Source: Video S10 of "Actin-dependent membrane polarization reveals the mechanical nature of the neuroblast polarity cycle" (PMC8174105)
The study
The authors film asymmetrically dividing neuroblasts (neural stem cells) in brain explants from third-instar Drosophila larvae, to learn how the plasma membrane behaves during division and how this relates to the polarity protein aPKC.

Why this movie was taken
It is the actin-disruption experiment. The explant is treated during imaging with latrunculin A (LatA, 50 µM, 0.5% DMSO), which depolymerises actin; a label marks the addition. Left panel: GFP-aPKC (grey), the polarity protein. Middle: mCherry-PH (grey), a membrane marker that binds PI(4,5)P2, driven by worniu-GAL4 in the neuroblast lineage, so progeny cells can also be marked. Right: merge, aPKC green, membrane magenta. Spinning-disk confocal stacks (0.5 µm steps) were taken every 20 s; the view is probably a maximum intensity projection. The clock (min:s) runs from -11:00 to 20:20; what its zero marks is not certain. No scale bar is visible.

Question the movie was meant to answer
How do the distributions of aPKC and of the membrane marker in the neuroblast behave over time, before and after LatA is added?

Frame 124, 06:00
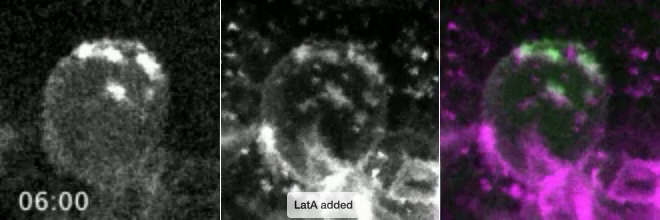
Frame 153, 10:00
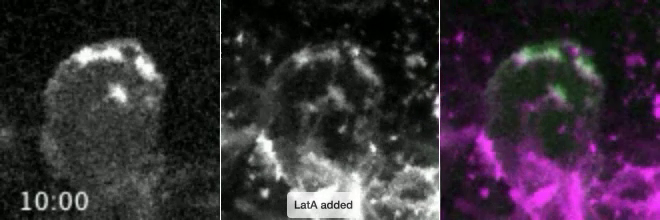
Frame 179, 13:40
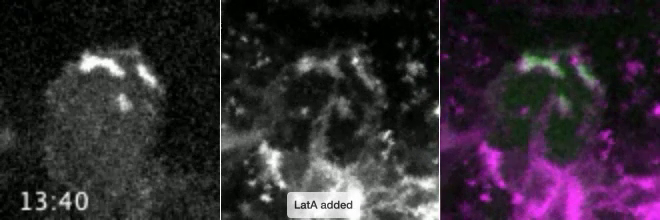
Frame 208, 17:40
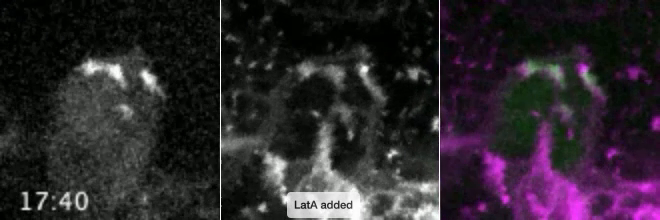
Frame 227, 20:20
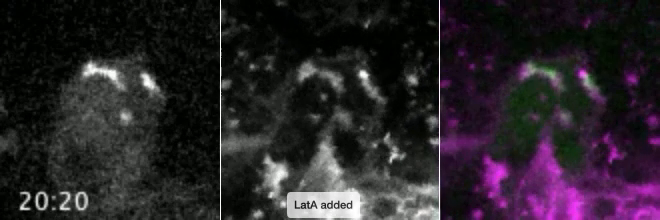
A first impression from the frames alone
A PH-marked column grows up the apical-basal axis under LatA, meets the island, then slumps into a wedge. Frames: a faint strand becomes a solid column, brightest at its progeny base. Its tip hooks toward the aPKC island around 14:00-18:20, and by 20:20 it has shortened and widened. Neuroblast PH dims over the same period, so bleaching cannot produce it. Knowledge: LatA should prevent both an actin-driven protrusion and a normal furrow. Inference: it may be a daughter cell extended by microtubules or passive pressure over a softened neuroblast, a slack neuroblast fold tethered at the island, or a membrane ingressing from the basal pole without an actin ring. Similar strands occur without LatA, so the drug may not be the cause.

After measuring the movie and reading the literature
Existing daughter-cell strand sharpens after actin drug
In one fly brain stem cell treated with an actin-dissolving drug, a strand from the daughter cells that was already there sharpens into a bright column and then partly fades and drops back, without clearly growing longer while it brightens.

What cannot be tested here comes first. There is no z-stack, one marker labels both neuroblast and daughters, and no paired control exists. Whose membrane the column is, where it lies in depth and whether the drug causes it are therefore untested. The event is seen in one cell.

The shape is real. A column stands between the daughter cells and the level of the aPKC island, peaks at about 18 min and has partly slumped by 20 min. But it does not start at 12 min: mound and strand are visible at 4-7 min and can be followed as one object. Contrast rises five to six fold from a trough at 12-13 min, but only about three fold from 6 min. The slump is about 11 px at the tip, with widening only at the base.

'Grows up' is only partly right. The tip is highest at 14-15 min and already lower at 16-18 min, when brightness rises most; tip-to-base length falls from 67 to 55 px. Signal concentrates: the share within 13 px of the ridge goes from 0.43 to 0.70. Against pure concentration, the amount of PH rises 1.2-1.5 fold between 14 and 18 min in raw units and up to 1.9 fold with one bleaching correction, then falls. Peak-relative width changes only from 20 to 13 px, so the clearing of the flanks contributes much of the effect.

My preferred reading is a raised daughter-cell contact that sharpens and then relaxes (about 60%). Such spikes are known: Fig. 2B shows them without drug, S5 has them, and a LatA-treated cell in S4A keeps one with a fixed tip. The late sharpening and slump were absent from both other LatA cells inspected (0 of 2; S4C from sampled frames), which speaks against a general effect of LatA.

Extension or thickening without actin stays possible because of the late gain. A neuroblast fold and a change of projection also remain; the cell shifts 14-17 px and the shift reverses with the slump. A furrow is unlikely, since no slit opens in GFP-aPKC, though a projection could hide a partial one.

Fig. 4F prints three stages of this same event without comment in the passages read. The nearest known result is the source paper's own progeny spikes. What is left as new is one late sharpening-and-slump episode after LatA, so interest is low.

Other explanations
1. Daughter process actively extended or thickened without actin (microtubules or passive pressure), about 17%. For: late gain in PH. Against: strand present early; tip does not advance while it brightens; S4A tip fixed. No microtubule marker.
2. Slack neuroblast membrane folded or tethered at the domain, about 12%. For: strand meets the domain arm in projection, faint lines continue to the cap, the cell outline deforms. Against: brightest at the progeny base.
3. Changing tilt, depth or drift of a static process as the sole cause, about 8%. For: 14-17 px cell shift that reverses with the slump. Against: ridge share and local contrast change strongly.
4. Ingression from the basal pole without an actin ring, about 3%. Against: no dark slit in GFP-aPKC along the column; it runs along the axis. A projection could hide a partial ingression, and no positive case was available to validate this test.
Bleaching cannot make a local peak rise, but it and display saturation confound the amounts.

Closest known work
PMC8174105 (source, opened; nearest): progeny contacts rise apically as spikes in untreated neuroblasts and relax after anaphase. Left as new: one cell in which such a strand sharpens, brightens and slumps late after LatA.
PMC6138640 (opened, passages): tubular, actin-rich membrane extensions at the neuroblast/last-born daughter interface, in interphase; no LatA in passages read.
PMC10331462 (opened, passages): latrunculin B leaves disorganised apical PH patches; apical, not progeny contacts.
PMC6524966, PMC8641948 (opened, passages): LatA effects on aPKC and actin flows; no such column in passages read.

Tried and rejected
My first reading, that amount stays constant and the column only narrows, was weakened by the follow-up test: in the cell's own frame PH rises from 55 to 80 between 14 and 18 min. The claim that the S4A spike also narrows was dropped: fixed cut-off 24 to 15-16 px at rows 140 and 148, but no change at row 156, and relative widths inconsistent. Base-width narrowing in a check partly reflects a cut-off tied to the rising column peak. Two PH walls 8-18 px apart at 9-15 min appear only in some rows and could be two strands. Three bleaching references disagree. The lower-left lobe becomes relatively poor in GFP, which could be deformation or a nucleus; unresolved. Searches gave no closer paper.

